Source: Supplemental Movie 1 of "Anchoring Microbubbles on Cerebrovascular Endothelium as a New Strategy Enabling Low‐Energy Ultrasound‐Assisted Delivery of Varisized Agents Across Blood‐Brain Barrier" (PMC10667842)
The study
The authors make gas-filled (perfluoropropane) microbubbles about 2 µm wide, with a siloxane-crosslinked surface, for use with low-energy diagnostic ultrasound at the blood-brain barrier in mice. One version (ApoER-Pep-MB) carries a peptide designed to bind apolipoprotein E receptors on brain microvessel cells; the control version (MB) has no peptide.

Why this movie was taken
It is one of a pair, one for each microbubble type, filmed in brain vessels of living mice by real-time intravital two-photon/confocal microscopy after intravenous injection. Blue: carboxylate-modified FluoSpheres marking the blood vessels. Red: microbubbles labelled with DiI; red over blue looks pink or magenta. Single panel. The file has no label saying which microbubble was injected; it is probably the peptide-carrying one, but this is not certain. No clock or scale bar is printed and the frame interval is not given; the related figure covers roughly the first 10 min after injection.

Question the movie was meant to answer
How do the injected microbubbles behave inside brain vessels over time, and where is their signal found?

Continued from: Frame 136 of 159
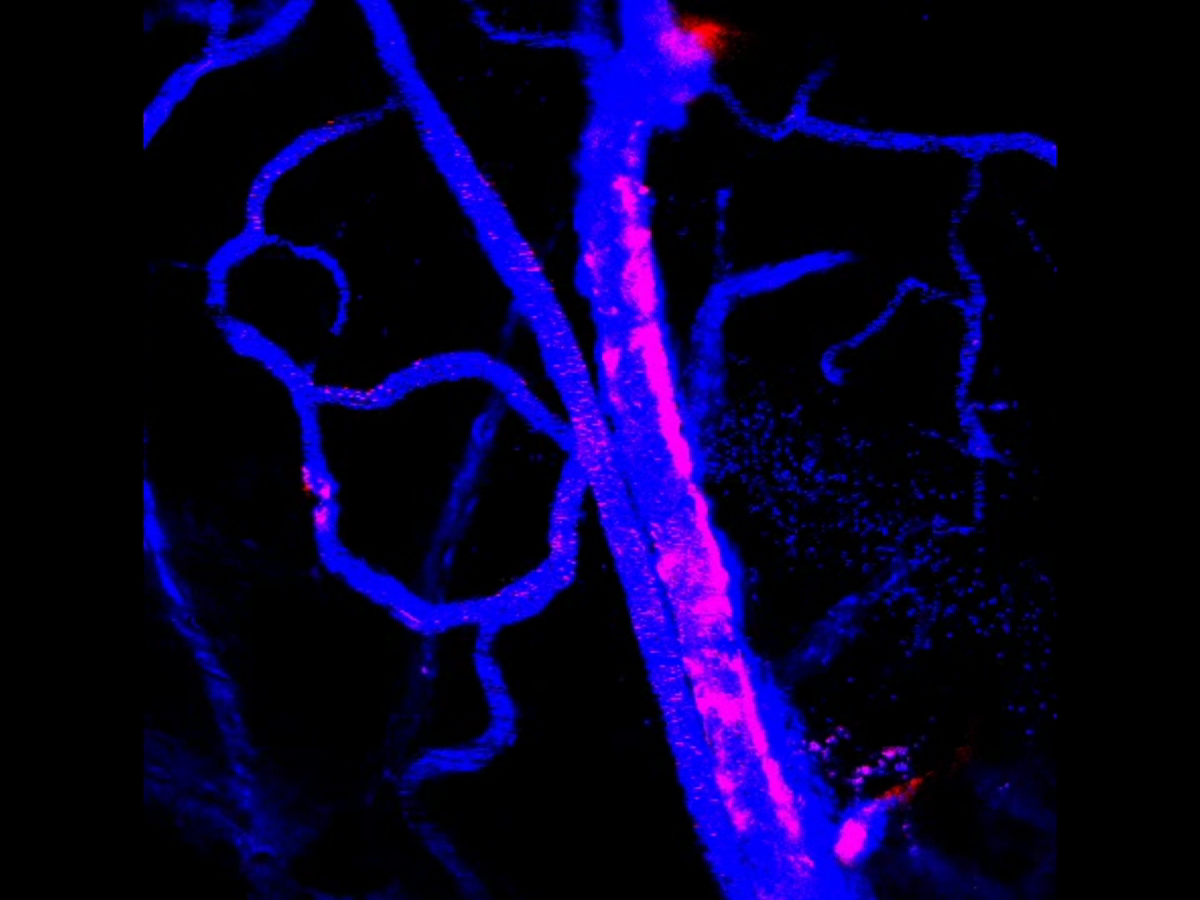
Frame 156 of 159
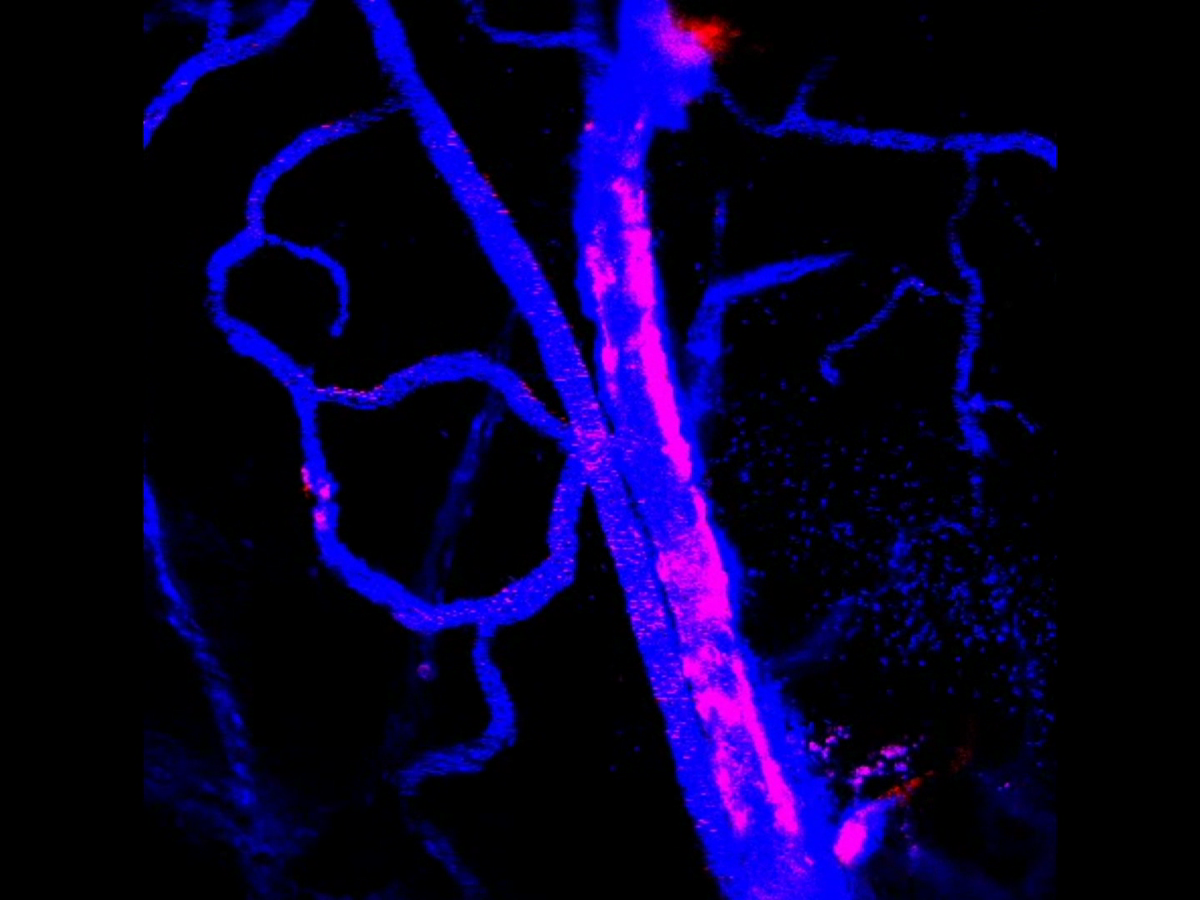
The venule wall adds to its DiI load again. At frame 147 the gap between the main band and the patches above it closes and stays closed, and the strongly labelled area is about a tenth larger than before; afterwards it is level to 156. On the side facing the arteriole, separate spots approach a discontinuous strip, and an oval patch stays fixed there throughout, so this margin is retaining material too, though the fine links between spots come and go. The gain again coincides with a whole-field step, so a pause or refocus hides its timing. The looping branch still holds its cluster, while dashes keep passing in its upper arm.

The FluoSphere dots thin out beside the venule and become densest farther out and lower. A continuing leak from this venule should stay densest at its wall. Fixed dots crossed by a moving focal plane should reappear in neighbouring frames, but most do not. Dispersal of beads already outside the vessel fits both features, although a tilting plane through fluid holding mobile particles would look similar. The distal capillary continues to fill intermittently. The dots still lack obvious DiI, so bubble crossing is unsupported.

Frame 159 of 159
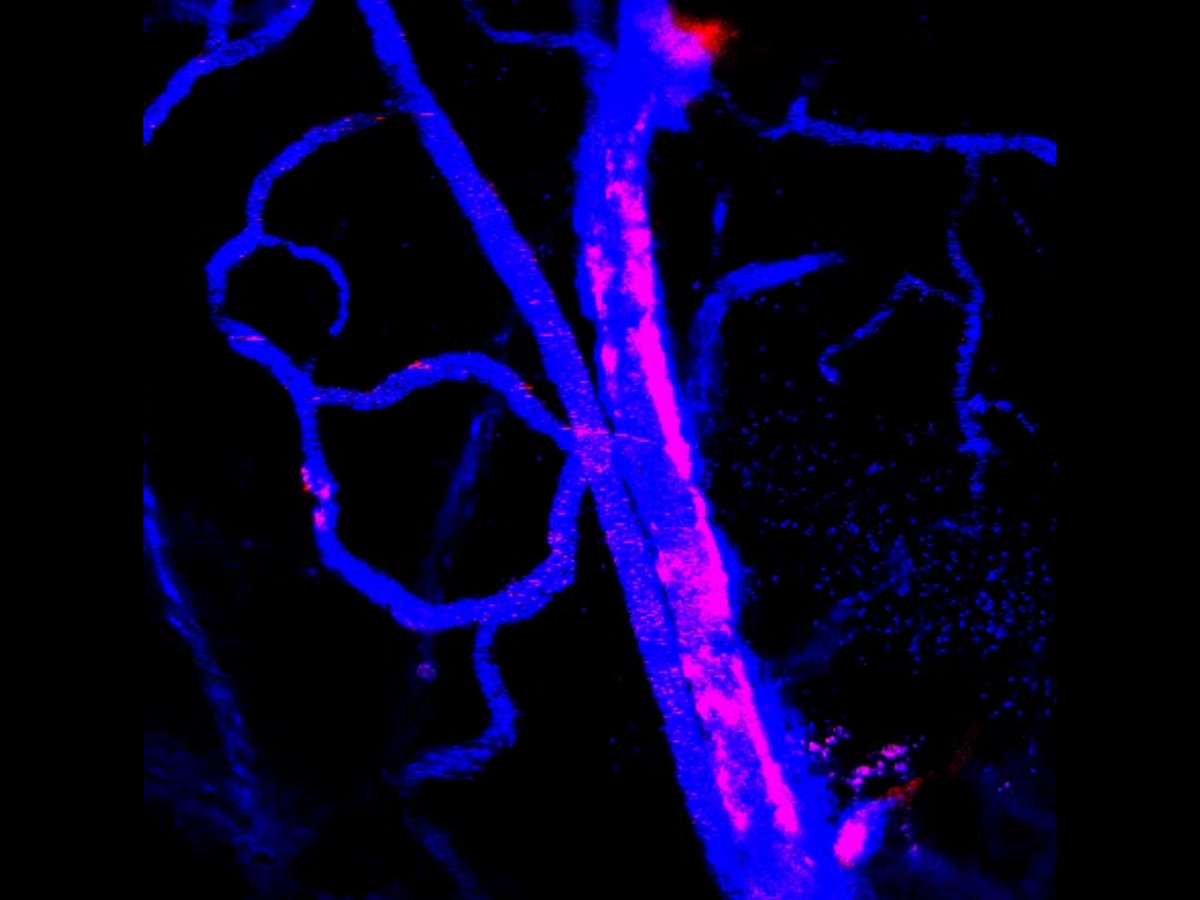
The venule wall ends the recording still holding its DiI, with the band, its narrow neck and the deposits facing the arteriole essentially unchanged. The strongly labelled venular area is now about four times that at frame 20, while the looping branch's cluster has not grown over the same span and the arteriole has formed no deposit. Blood still carries labelled material past them: at frame 159 new streaks cross the arteriole and loop. Some lie along the scan direction rather than the vessel axis, as expected for bubbles crossing within a few scan lines. The mixed DiI and FluoSphere grains by the lower short vessel stay put, perhaps inside phagocytes, while the FluoSphere-only dots keep changing.

In the companion movie of the other bubble type, DiI stays as fine, changing grains spread through all large vessels, with no growing wall deposits. This supports a bubble-dependent difference, although each movie shows only one field. In mice, transferrin-receptor-targeted nanoparticles bind capillaries and venules but not arterioles, fastest in capillaries and slowest in pial venules (PMC8257611). Sparing of the arteriole therefore fits receptor binding, but retention mainly in a venule, with little in capillaries, does not point to it alone. Slow flow and leukocyte capture remain plausible; entry into endothelium or brain is not shown.

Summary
Brain blood flow carries the microbubbles, while vessel walls, or cells attached to them, hold a growing share of the DiI-labelled material. At frame 1 the broad vessel, probably a venule, already has separate DiI patches, and a looping branch holds a cluster. By frame 20 these prove stationary, while brief DiI dashes keep changing in the probable arteriole and loop. The venular deposits then extend: beads fill a gap by frames 54–56, a bridge forms at 92, its thin neck thickens at 129, and the patches above join the band at 147. Spots along the arteriole-facing side become a patchy strip. The strongly labelled venular area grows about fourfold from frame 20 to the end. The arteriole builds no deposit, and the looping cluster stays anchored without growing after frame 20. Much of the gain comes in steps about every 18 frames, probably pauses or refocusing, so its rate is unknown. The steady looping cluster makes a general focus or brightness change an unlikely cause of the whole rise. Outside the filled vessels, DiI builds up beside the venular bulge and in grains near a lower short vessel, and mobile FluoSphere dots appear next to the venule and spread outward.

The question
The movie largely answers this for location: some labelled material circulates and some is retained and accumulates, mostly along the venule. Frames 1, 20 and 38 show stable retention beside changing dashes; frames 56, 92, 111, 129 and 147 show the venular load increasing. In the companion movie of the other bubble type, DiI remains fine, changing grains in all large vessels, without growing wall deposits. This is consistent with retention depending on the bubble surface and with this being the peptide-carrying type, but the files are unlabelled and each shows one field. Most DiI overlaps the FluoSpheres, so it is in or on vessels. Signals beyond the filled lumen do not prove crossing. The movie cannot show whether ApoE receptors cause retention, whether endothelium takes up bubbles, or whether DiI still marks intact bubbles. The frame interval is also uncertain.

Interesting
1. The venule retains far more DiI than the arteriole or capillaries. In mice, transferrin-receptor-targeted nanoparticles avoid arterioles but bind fastest in capillaries and slowest in pial venules (PMC8257611), whereas leukocytes usually adhere in venules (PMC5438556). Slow flow or leukocytes could therefore add to any peptide binding. I am confident of the pattern in this field, not its cause. Test with leukocyte and endothelial markers, flow measurements, receptor blockade and control bubbles in matched vessels.

2. Grains carrying both DiI and FluoSpheres gather beside a lower short vessel; they are barely visible at frame 38, clear by 66–76, then gain DiI while staying fixed. Perivascular macrophages, phagocytic cells found around brain arterioles and venules (PMC7154594), may have taken up both, or the grains may lie in an unresolved vessel. Confidence is low to moderate. Test with CD206 and vessel-wall labels in z-stacks.

3. Two other signals develop outside the filled lumen. DiI beside the venular bulge strengthens mainly from about frame 56 to 110, then stays local. FluoSphere dots without obvious DiI multiply beside the venule from 92, rearrange between frames and later thin near its wall while remaining dense farther out. Restricted leakage, an unfilled side vessel, wall-associated cells or shifting depth could contribute; confidence in any one is low. Test with an independent plasma tracer, z-stacks, basement-membrane labelling and electron microscopy, plus a gas-sensitive ultrasound readout to separate intact bubbles from transferred dye.

